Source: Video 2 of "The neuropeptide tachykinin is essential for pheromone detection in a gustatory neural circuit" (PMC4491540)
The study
The authors use courtship tests, genetic manipulation and live calcium imaging to ask which taste neurons and brain circuits of Drosophila melanogaster handle CH503, a low-volatility pheromone that males transfer to females at mating and that inhibits courtship by other males.

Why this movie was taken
To measure calcium in neurons labelled by ppk23-Gal4 (ppk23 is an ion channel of the pickpocket family) on the proboscis of a live, immobilised adult male. These cells express the calcium sensor GCaMP5; fluorescence rises with calcium and is shown in pseudocolour for intensity. Single panel, with no labels, clock or scale bar visible in the frames supplied; the field is said to include cell bodies and projections, but which is which is not marked. Spinning disk confocal, four 0.5 µm Z-slices every 0.8 s, 120 frames (about 96 s). By the general protocol, three images precede addition of 500 ng CH503 in solution, and 117 follow; the moment of addition is not marked.

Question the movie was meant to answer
Does GCaMP fluorescence in these neurons change after CH503 is added, and if so where and with what time course?

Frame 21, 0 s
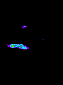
The cells here are ppk23-Gal4 taste neurons of a male's proboscis. Gustatory receptor neurons are bipolar: a dendrite reaches into a taste bristle, where molecules enter through a pore, and an axon carries spikes to the subesophageal zone of the brain. Ppk23 belongs to the DEG/ENaC family of sodium-permeable channels; on the legs its neurons detect cuticular pheromones [PMC3967927], while on the labellum ppk23 neurons also respond to high salt [PMC6181562]. If CH503 excites these cells, depolarisation should let calcium in, mainly through voltage-gated channels, and calcium binding to the calmodulin part of GCaMP5 would make it fluoresce more. The test is whether the proboscis itself senses this courtship inhibitor.

This is not the baseline. Twenty images come before this one, so if CH503 followed the third, as the protocol says, it arrived about 14 s ago at 0.8 s per image (the labels count from here and run about a fifth long). In those first three images no cell passes the display cutoff, which hides resting calcium rather than proving there is none. The elongated structure flashed strongly about 10 s ago, was nearly gone one image later, and now lights again with two stronger spots, possibly adjoining cell bodies or a soma with its process. The smaller structure, still weak, has been gaining signal for about 6 s. One site flashes while the other builds up; CH503 could drive either, but so could the solution itself or movement.

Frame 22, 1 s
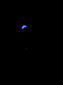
The elongated structure goes from strong signal to almost nothing in one image, while the small one keeps its position and brightens modestly. Its flash about 10 s earlier was nearly as brief, so this is a repeated event and not a resting level being lost. By the protocol CH503 arrived some 15 s ago, so a response is possible in either structure.

Pumps and exchangers could be clearing calcium after a short burst of spikes. GCaMP5 itself is fast enough, with a half-decay near 0.3 s in a test tube [PMC3586699], and a high display cutoff would hide the tail of a fade. Calcium in cell bodies usually clears more slowly than that, so tissue moving in depth is a strong alternative: muscles can still shift an immobilised proboscis, and the four slices span only about 2 µm, less than a typical fly soma. A slight tilt could take one structure out of focus and bring the other in.

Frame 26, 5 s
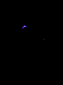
The small ppk23 structure shows no sustained calcium rise over these seconds, although by the protocol CH503 has been present for about 15 to 18 s. It stays in place: its GCaMP signal dips at about 2 s, recovers by 3 to 4 s, then falls and narrows by 5 s. A volley of spikes would be expected to build calcium over successive images, whereas this wavers both ways, as a weak signal near the display cutoff would. Most specks come and go, but one persists from 1 to 2 s where the elongated structure's tip had been, so it is probably a dim remnant of that structure and not noise.

A slow or uneven response would not be surprising. CH503 is a large, oily molecule that must reach a bristle pore and cross the watery lymph around the dendrite, perhaps with help from carrier proteins.

The elongated structure has otherwise not returned, so its appearance at 0 s was a brief flash, whether of calcium or of focus. The small structure's brightening at 1 s now looks like part of its flicker.

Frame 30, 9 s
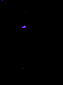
The ppk23 neurons still show no sustained calcium response over this interval, roughly 20 s after CH503 should have arrived by the protocol. The one clearly visible structure stays in place while its GCaMP signal weakens at 6 s, recovers at 7 s, falls at 8 s and is back at 9 s. The 9 s signal is no larger than this flicker. Separate calcium bursts at this pace would probably blur together, because a cell body takes time to pump calcium out. Noise on a dim signal explains the alternation more simply.

Some of the faint specks recur in place: one beyond this structure returns at 9 s where it was at 5 s, and two others at the field's edges also come back. They could be dim parts of labelled neurons hovering at the display cutoff, though fixed detector spots would do the same. If they are neurons, a real response should make them brighten and stay visible.

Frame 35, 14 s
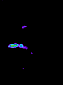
The elongated ppk23 structure, one neuron or an adjoining pair, goes from undetectable to strong GCaMP signal between 13 and 14 s, far beyond the small structure's flicker. Two bright parts taper into a thin extension, with a spot farther along its line, probably cell bodies and a process. A barely detectable point at 13 s lies where the extension ends, but it is too faint to show which way any signal spread.

This is the third such flash in the same place: one came about 10 s before 0 s, one at 0 s, and the spacing is similar, 12 and then 14 images. By the protocol all three follow CH503, the present one by about 25 s. A burst of spikes could do this, since calcium enters quickly and GCaMP5 can brighten within one imaging interval; repeated bursts would then be a pulsed response. Repeated muscle contraction that lifts the structure into focus would look alike, and nothing here measures movement. The small structure nearby hardly changes, which weakens a field-wide focus shift, though a local tilt remains possible.

Calcium would be more likely to fade over several images; movement could erase it at once.

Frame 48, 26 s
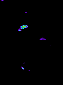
Several ppk23 neurons, or parts of them, now show the first sustained GCaMP rise. The small structure climbs almost without pause from 14 to 26 s and spreads; an adjoining spot flickers until it strengthens and joins it at 26 s, perhaps a process or second cell. Other sites, including the recurring spots at the field's edges, strengthen and mostly persist from 19 s. That meets the earlier test for real labelled tissue and argues against fixed detector spots.

A gradual, maintained rise would fit steady firing, with calcium entering faster than pumps remove it. By the protocol CH503 has been present for 25 to 36 s, so it could be the cause, though slow focus drift could contribute and so could the solution itself, because labellar ppk23 neurons also respond to salt [PMC6181562].

The elongated structure behaves differently. It is gone one image after its 14 s flash, then returns at 23 s only as a faint flash lasting one image, together with its distant spot. The small structure brightened as the elongated one vanished at 0–1 s and again at 14–15 s, which could mean an exchange of focus, but it does not dip at 23 s and keeps climbing in between. Movement may therefore add to its first step without explaining the later climb.

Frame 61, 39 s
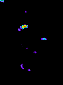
The ppk23 neurons keep their calcium raised, and in the brightest structure it climbs further. Its GCaMP signal builds gradually to a peak near 37 s and is almost as high at 39 s, without shifting position, as expected if calcium entry stays ahead of removal. The structure at the field's corner also strengthens overall, while the one to the side flickers before ending brighter. Near the lower edge, signal extends along a curved path by 33 s, probably a neuronal process, then wavers. Together these fit a slow, uneven response to CH503, though focus drift remains possible.

The elongated structure flashes twice more in its old place. At 27 s it lights for a single image. At 37 s it returns with its extension and distant spot, still holds part of its signal at 38 s and is almost gone by 39 s, so this time the loss is stepwise, as calcium clearance over about two images would be. Because the brightest structure stays high throughout, the exchange considered at 26 s does not hold, which weakens whole-field tilt. Repeated brief bursts and repeated local movement both remain possible.

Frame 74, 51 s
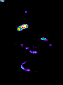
The brightest ppk23 neuron is still gaining calcium, so the high point noted near 37 s was not its peak. Its GCaMP signal rises only slightly until about 45 s, first touches the top of the display scale at about 47 s and saturates a growing area by 51 s, where any further rise would be hidden. The adjoining spot strengthens too and forms its own maximum, so it is probably a second cell or separate compartment rather than spillover. A climb this long far outlasts GCaMP5's own kinetics; steady firing, as CH503 slowly accumulates at the dendrites, could sustain it.

The elongated structure flashes again in its old place at 47 s, now continued by a broken chain that includes its distant spot. The old part is nearly gone in the next image, whereas the chain lingers, fades and partly returns by 51 s, so the two ends of this line of cells or processes no longer behave alike.

Elsewhere the rise is weaker. The side and corner structures flicker and end only slightly brighter. The curved process near the lower edge shows more of its length, probably as dim stretches cross the display cutoff, not through growth. Unequal gains in fixed positions favour cell-specific calcium, but do not exclude focus drift or a solvent effect.

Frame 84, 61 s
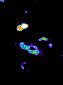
The brightest ppk23 neuron keeps its calcium high. Its GCaMP signal saturates the display over a wider area, while the adjoining cell or compartment climbs until a small spot in it reaches the top of the scale at about 58 to 61 s. Both stay in place, consistent with maintained firing, possibly driven by CH503.

The chain and the inner end of the elongated structure flash together twice, at 52 s and, more strongly, at 61 s. Each time an upper body and a lower body light up, the lower one curving round a dark centre that closes into a loop at 61 s; the centre could be a nucleus, since GCaMP5 is largely excluded from nuclei. After the first flash the upper body is gone in one image, but the lower body fades over about three images, to 55 s, before wavering. A fade of that kind is what calcium clearance after a burst should look like, while the upper body's sudden loss still suggests movement out of focus. A gradual decay after 61 s would again favour a burst.

Nearby, the side structure brightens and a spot beside it strengthens and persists, whereas the curved process and corner structure weaken. These opposite trends suggest no uniform calcium rise, though focus drift could contribute.

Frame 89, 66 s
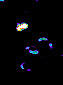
The brightest ppk23 neuron and its partner hold their calcium high, and the partner is still gaining: the part of it at the top of the scale enlarges and joins the neighbour's saturated area by 66 s. The partner lags the first, as if each cell or compartment had its own gain or access to CH503, although the saturated display hides any plateau or fall in the first.

The elongated structure loses most of its upper body and its extension between 61 and 63 s, while the lower body falls by about a third over the same two images and then wavers without further steady decline. Calcium clearance after a burst could produce a fade over seconds, but such unequal loss also fits a slight tilt, so the decay test set at 61 s is inconclusive. The lower body is left brighter than before the flash.

The curved process at 63 s briefly links with the spot beyond its end, so both probably belong to one structure. Its arc could instead be cytoplasm around a nucleus, as suggested for the loop. The side structure shows no clear trend.

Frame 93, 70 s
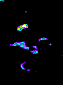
The brightest ppk23 neuron and its partner hold their high calcium until 69 s, then abruptly lose GCaMP signal by 70 s. The first keeps a smaller saturated core and the partner falls below saturation, yet both remain far above their early levels, so the long rise has not been undone.

In the same interval, a branched body with a tapering extension appears from almost nothing in the place where the elongated structure flashed between 0 and 47 s, so it is probably the outer part of that structure returning. Calcium could jump this fast during a burst, but a simultaneous cutoff of entry in two other cells would normally leave a fade over several images. Local movement in depth explains both changes more simply, especially since the spot beside the side structure also dims. None of the earlier flashes took the brightest pair down with it, so this one differs from them. The lower body and the curved process change little, so the whole field did not shift equally.

This revives the exchange that the 39 s note set aside; gradual recovery of the brightest pair would instead favour a real calcium change.

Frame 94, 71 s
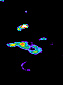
The elongated ppk23 structure gains GCaMP signal along its whole length, including the lower body that barely changed by 70 s. The upper body develops a strong core, its extension brightens, and the lower body closes into a loop joined to it. The outer part in its early place and the lower body are thus strongly lit in one image, which shows that they are separate parts of one line of cells or processes, and that the lower body is not the early structure displaced. A burst still under way could raise them together, with calcium entering faster than it is cleared, but so could further movement into focus.

The loop resembles the one seen at 61 s, so it is probably stable anatomy: cytoplasm around a nucleus, or processes enclosing a gap.

The brightest neuron and its partner neither recover nor fall much further. A step down that then holds fits a changed focal position better than calcium clearance, although one second is too short to decide. Because they stay nearly steady while the elongated structure climbs, the exchange revived at 70 s is not one-for-one, leaving room for a real calcium rise. The curved process weakens and the side structure hardly changes, so the gain is local and cannot be assigned securely to CH503.

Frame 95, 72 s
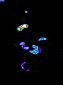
The elongated ppk23 structure loses most of its GCaMP signal within about a second. Its extension almost vanishes and the upper body's strong core drops to two weak patches, while the lower body dims much less and keeps its core, though its loop opens on the side facing the upper body. Pumps could be clearing calcium after a burst; GCaMP5 itself can follow this fast [PMC3586699], but calcium in a cell body usually clears more slowly. The upper part was also lost faster than the lower at 47–48, 52–53 and 61–63 s, which would fit the upper part moving out of the thin imaged depth, or two cells that clear calcium at different rates. The room left at 71 s for a real calcium rise is narrower but not closed.

The brightest neuron and its partner hold their reduced level instead of recovering as the elongated structure fades. This argues against a reversible exchange of focus between them: any movement must be local, or the pair has settled at lower calcium. Their signal remains far above the early level, still compatible with a sustained response to CH503. The side structure and the isolated spot beyond the brightest pair gain slightly, within earlier flicker.

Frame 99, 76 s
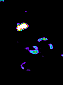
The brightest ppk23 neuron and its partner regain the GCaMP signal they lost at 70 s, slowly at first and then steeply, until both saturate the display as one broad area at 76 s. The partner gains most, crossing from mid-scale to the top mainly after 74 s. Renewed calcium entry on top of a sustained response to CH503 could do this, and the 70 s note said gradual recovery would favour it.

Yet the company they keep points to movement. The upper body of the elongated structure fades away over the same seconds, while a cell or process beside the side structure, probably the spot that dimmed by 70 s, reappears and enlarges from 74 s. A tissue tilt slowly relaxing would reverse all three changes, so the 72 s note dismissed a reversible exchange too early. The isolated spot beyond the pair dims, however, and the lower body ends little changed, so any tilt is local. What survives either reading is the pair's high signal, far above its early level.

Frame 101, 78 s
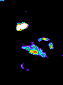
The lower part of the elongated ppk23 structure regains strong GCaMP signal, mostly within the last second. At 77 s its lower body brightens slightly and its arc extends. By 78 s that body has a strong core, signal reaches toward the former upper body, and a tapering stretch appears on the opposite side, where there had been only faint specks. The outermost part, last lit at 70–71 s, stays undetectable. Rapid calcium entry during a burst of firing could lift core and processes together.

The brightest neuron and its partner stay saturated, their joined area filling in slightly, while the side structure and the cell or process beside it also strengthen. The see-saw tilt favoured at 76 s therefore does not hold here, although saturation could hide a modest fall in the pair. Movement remains possible: the loop's dark centre largely fills, as if cytoplasm above or below a nucleus had come into focus. The curved process shortens and dims, so the gain is not field-wide. A fade over several seconds would favour a calcium burst, perhaps driven by CH503.

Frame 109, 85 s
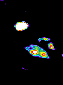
The lower part of the elongated ppk23 structure now holds a raised GCaMP level and builds on it, instead of fading back as proposed at 78 s for a brief burst. It loses about a quarter of its signal by 80 s, a partial fade, then climbs until part of its core saturates. The stretch on the side away from the former upper body develops its own core, nearly as strong, so it is probably a second cell body and not merely the process suggested by its taper.

The climb is not all gradual. At 83 s both cores jump within one image, the loop's dark centre, which had reopened by 80 s in its old place, fills, and signal reaches toward the former upper body. A second later the centre clears and both cores ease back, the first more, to levels they then keep. A burst on top of steady firing could do this, but the filling centre suggests that part of the jump was movement in depth.

The cell or process beside the side structure is the cleaner case: it climbs smoothly through the same seconds with no jump at 83 s, and the brightest pair stays saturated over a slightly fuller area. Steady firing with calcium entry outpacing removal, perhaps driven by CH503, explains this well. Still, the curved process shrinks to remnants and the corner structure weakens, so slow focus drift may contribute.

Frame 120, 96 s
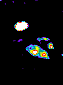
The ppk23 neurons have settled into a high-calcium plateau that lasts to the end of the movie. The brightest pair stays saturated, and the elongated structure keeps both cores strong, so its climb up to 85 s has levelled off instead of reversing. Such persistence fits continued firing with calcium entry and removal nearly balanced, perhaps because oily CH503 lingers at the dendrites; weak calcium clearance could also contribute.

Both cores dip at 87 s, brighten together at 89 s and ease back by 92 s. A brief shared burst is possible, but the loop's dark centre fills at 89 s and clears again only by 96 s, so slight movement in depth probably contributes.

A faint patch persists from 91 s between the pair and the elongated structure, while the curved process nearly disappears. The maintained rise is therefore confined to certain cells. Its slow onset after the expected addition is compatible with a CH503 response, but without a solvent control here the cause remains unproven.

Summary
Ppk23-Gal4 taste neurons should turn CH503 contact at a bristle into depolarisation, calcium entry and spikes sent to the brain; GCaMP5 reports only the calcium step. Label 0 s is the twenty-first image, so by the protocol CH503 arrived about 14 s before it. In the first three images nothing passes the display cutoff. One fixed neuron shows a trace just after the expected addition, gains signal from about 6 s before label 0 s, flickers until 14 s, then climbs steadily and first reaches the display ceiling at 47 s. Its neighbour follows at about 58 s. Both step down at 70 s, recover by 76 s and stay high to 96 s.

A line of cells or processes, the elongated structure and the chain beyond it, behaves differently. It flashes for one or two images about 10 s before label 0 s and at 0, 14, 23 (faintly), 27, 37, 47, 52, 61, 70–71 and 78 s. The early flashes light its outer part; from 52 s a lower body joins, keeps signal between flashes, and with a second core climbs to 85 s and holds. At 71 s outer part and lower body are lit together, so they are separate parts and not one body that shifted.

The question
Partly. GCaMP fluorescence rises after the expected addition in several fixed places. The strongest evidence is the fixed neuron and its partner: nothing above cutoff in the three baseline images, a slow rise beginning roughly 8 s after addition, and saturation lasting to the end apart from the 70–76 s dip. The lower body, second core and the cell or process beside the side structure rise later, clearly at 78–85 s. The curved process and corner structure strengthen and then fade, so the lasting rise is selective. The pair's response is slow and sustained, without visible adaptation, though saturation hides its true peak; the elongated structure's is pulsed. In the study's Gr68a leg recording the cells step up in the image right after the third and stay up, much faster than here. In its ppk23 leg recording most of the field flickers together, already in the second image, so flicker of ppk23 signal need not be caused by CH503. Cause is not settled: addition is unmarked, the display hides resting signal, focus shifts occur, and none of the three recordings is a solvent control.

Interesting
1. The brightest neuron reaches the top of the scale about 10 s before its partner. In leg bristles ppk23 neurons occur in pairs with different pheromone tuning [PMC3967927]; on the labellum most bristles with ppk23 neurons hold one, but six short ones hold a second that also carries the bitter receptor Gr66a [PMC6181562]. The two could be such bristle partners, or neighbours with unequal access. Low confidence; label Gr66a cells separately and test several doses.

2. The elongated structure flashes repeatedly, 4 to 14 images apart, while most other sites do not follow, except at 70 s. Repeated bursts or repeated muscle contraction could do this. The lower body's fade over about three images after 52 s favours calcium; the upper part's loss in one image favours movement, although GCaMP5 can switch off that fast (half-decay about 0.3 s in a test tube [PMC3586699]). Low confidence; co-express a calcium-insensitive red marker, image deeper stacks, and record spikes from single bristles.

3. Calcium stays high for tens of seconds in the pair. Lingering CH503, slow calcium clearance or salt in the solution could explain this, since labellar ppk23 neurons respond to high salt [PMC6181562]. Moderate confidence in the persistence, low in its cause. Wash out the solution and compare solvent alone.

4. A dark-centred loop recurs at 61, 71, 80 and 96 s, probably cytoplasm around a nucleus. It fills at 78, 83 and 89 s, when nearby cores brighten, which suggests focus changes contribute to those jumps. Moderate confidence; add a nuclear marker and measure the GCaMP-to-red ratio.

